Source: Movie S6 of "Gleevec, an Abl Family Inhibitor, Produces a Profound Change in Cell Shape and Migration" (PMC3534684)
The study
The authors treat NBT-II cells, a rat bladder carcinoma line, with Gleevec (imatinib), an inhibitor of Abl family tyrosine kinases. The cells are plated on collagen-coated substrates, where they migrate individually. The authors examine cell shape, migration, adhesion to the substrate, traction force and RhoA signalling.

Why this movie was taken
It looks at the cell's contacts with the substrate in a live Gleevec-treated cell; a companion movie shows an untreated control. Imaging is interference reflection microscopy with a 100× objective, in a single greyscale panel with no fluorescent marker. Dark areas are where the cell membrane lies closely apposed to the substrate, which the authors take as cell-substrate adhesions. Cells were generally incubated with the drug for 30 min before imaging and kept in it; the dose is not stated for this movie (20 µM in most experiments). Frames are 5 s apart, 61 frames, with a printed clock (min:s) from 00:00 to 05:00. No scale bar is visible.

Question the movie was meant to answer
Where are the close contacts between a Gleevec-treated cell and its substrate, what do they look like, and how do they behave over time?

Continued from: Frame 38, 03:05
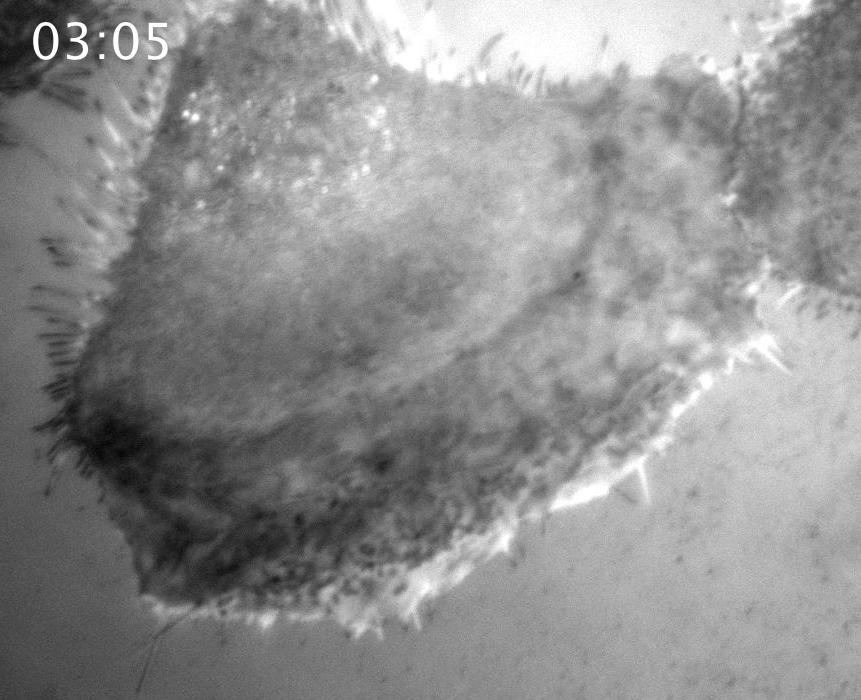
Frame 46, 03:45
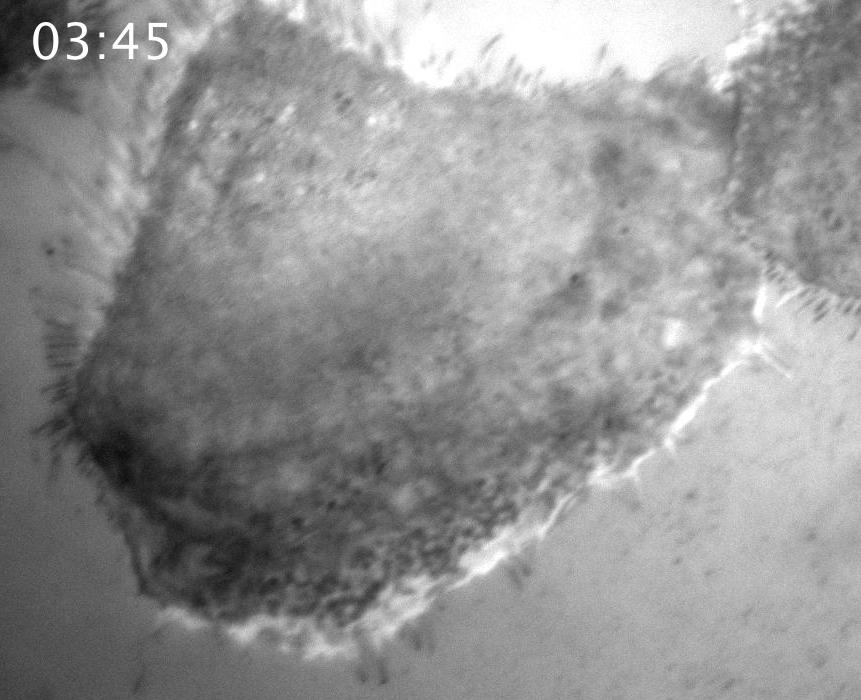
The cell pushes out a fast local protrusion at its lower-left front, and the grip fills in behind it. From about 03:10 a bright, rounded lobe of raised membrane surges onto bare collagen, then nearly stops by 03:30–03:35, probably a burst of actin assembly. Dark spots then occupy much of the ground under the earlier ruffle, most clearly by 03:30–03:40. This strengthens the earlier idea that raised membrane settles onto the collagen and forms many small contacts.

Within this band the contacts remodel quickly. Between sharply focused views about 30 s apart many spots have changed, while specks on the collagen and the left-side spikes keep their pattern. What remains has not slid, and a few inner spots hold their places throughout, so the front seems to mix short-lived contacts with longer-lasting ones.

Short dark processes lengthen beyond the advancing margin by about 03:20 and persist. Their position ahead of the edge favours filopodia lying close to the collagen over retraction fibres. Nearer the junction, by contrast, the thick fold thins and draws slightly inward, and its long spike shrinks by 03:20, so protrusion is local. The broad left-corner contact continues to shrink from its outer side. Softer focus at 03:45 blurs the lower-left fibre, so its fading does not show detachment.

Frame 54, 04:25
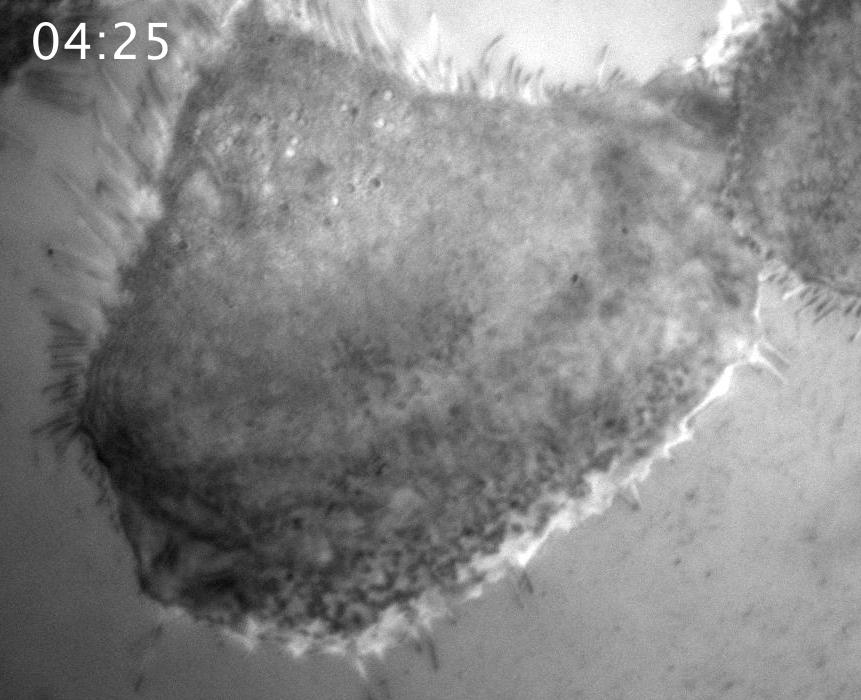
The cell keeps advancing its lower margin from the middle toward the junction while its left side goes on drawing in, so these two sides behave like a front and a rear. The lower-left lobe, by contrast, has stopped, and dark spots fill the ground beneath it, so protrusion has moved along the front. In the middle of the lower margin, a raised fold thickens by 03:50. The edge then creeps outward and dark spots gradually fill the ground behind it, most clearly by 04:20–04:25, again fitting small close contacts forming as lifted membrane settles. One short process ahead of the edge barely moves until the margin reaches its base by about 04:20. This suggests a filopodium anchored to the collagen and overtaken by the edge; a neighbouring process still lengthens.

At the left corner, the cell body recedes slightly further while the outer ends of the spikes stay put, exposing more of their length. This continues the withdrawal seen earlier and strengthens their reading as retraction fibres. The broad contact keeps narrowing as its outer edge moves inward. Actomyosin tension probably pulls it in. Spots beneath the cell centre come and go with focus, so they need not be new contacts.

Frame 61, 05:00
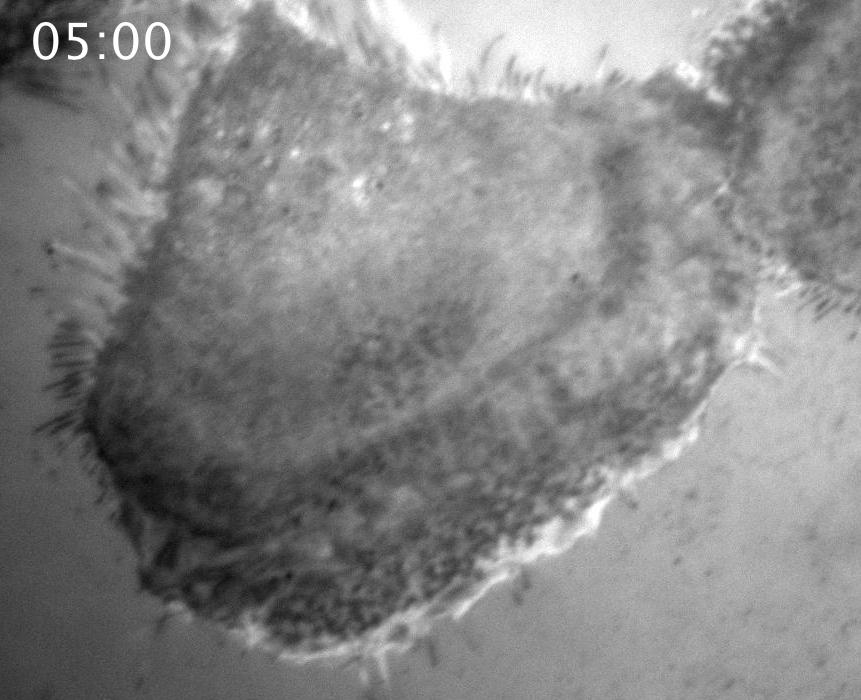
The cell advances at its front by repeating its protrude-and-settle cycle. The middle of the lower margin bulges outward between two short processes that barely move, and by 04:50–05:00 the edge has reached their bases, supporting anchored filopodia. Dark spots fill in close behind the rim, consistent with new small contacts; blur near 04:40 hides their exact timing.

Nearer the junction, settling occurs with little advance: by 04:50 dark streaks replace much of the thick fold, leaving a bright island of membrane probably still lifted. The neighbour likewise gains speckled contact beneath its raised upper margin by 04:55–05:00.

At the left corner, the body edges slightly inward while the outer ends of its retraction fibres stay attached. The pale curved band between the cell centre and the contact band, seen on and off since 00:35 and weak around 04:25, is clear again and straighter. It may be a ventral membrane ridge over a tensed actin bundle, but its dependence on focus makes a higher structure, such as the boundary between lamella and cell body, at least as likely. Over five minutes, contacts remain mostly peripheral, small and numerous, added at the front while the left side withdraws and its broad contact shrinks.

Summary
The NBT-II cell grips collagen through many close contacts near its periphery and moves as one polarised body, extending by lifting membrane forward and setting it down. At 00:00 a speckled contact band lies behind the lower margin and a broad dark contact fills the left corner. From then on the lower margin advances and the left flank withdraws, while rim folds and spikes remodel within seconds. The facing edges of the cell and its neighbour draw together. Protrusion is uneven: from 02:05 a spike in the middle of the front becomes a wider ruffle, a fast lobe surges out at the lower left at 03:10–03:35, and advance then shifts toward the junction. Dark spots occupy the ground behind the edge by 03:05, 03:30–03:40 and 04:20–05:00. The withdrawing left side leaves retraction fibres whose outer ends stay near the collagen. Its broad contact shifts inward, shrinks progressively and is broken up by 05:00. Actin assembly probably drives the front and actomyosin the rear, though neither is seen.

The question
The movie answers this partly. Location and appearance are clear: the close contacts are mostly peripheral, as small, numerous, closely packed spots behind the advancing lower margin, plus one broad patch at the withdrawing left corner (00:00, 01:55, 03:05, 05:00). The band moves forward with the margin, with new spots where raised membrane lay (02:25 versus 03:05; 03:10–03:40; 04:20–05:00), while the left contact is given up from its outer side. In sharply focused views after 03:05, much of the spot pattern changes within about 30 s without sliding, while a few inner spots last longer than a minute. Exact lifetimes remain uncertain because focus and brightness shift. Reflection alone does not prove that each spot is an adhesion, but another treated cell in this study, expressing paxillin, shows a similar rim of small puncta at its leading margin. The study's untreated reflection movie shows a front edged with dark spikes and a long tail of dark fibres. One cell of each cannot show which differences Gleevec causes.

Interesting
Firstly, the withdrawing left side leaves many fibres with dark outer ends (03:05, 05:00), which stay almost still while the margin retreats. Adhesions at their tips may outlast the cell body's departure, so rear release could be incomplete. In other cells, integrin αVβ5 is prominent in retraction fibres (PMC10920918). I am fairly sure of the fibres, but not that integrins hold these tips. Imaging paxillin and integrin alongside reflection, then cutting fibres by laser, would test this.

Secondly, a pale curved band separates the centre from the peripheral contacts. It is visible from 00:35 to 02:40, weak at 03:30–04:25, and clear and straighter at 04:45–05:00. It could be ventral membrane raised over a tensed actin arc, or the boundary between lamella and cell body. Confidence is low, because it changes with focus. Labelled actin and myosin, with acute blebbistatin treatment, would help decide.

Thirdly, the bright gap beside the neighbour, still open in its upper part at 02:00, narrows to a beaded line by 03:05 and stays mostly closed at 05:00. The cells may be forming a junction or merely overlapping. Closer approach is well supported, a junction unproven. E-cadherin imaging and calcium removal would test it.

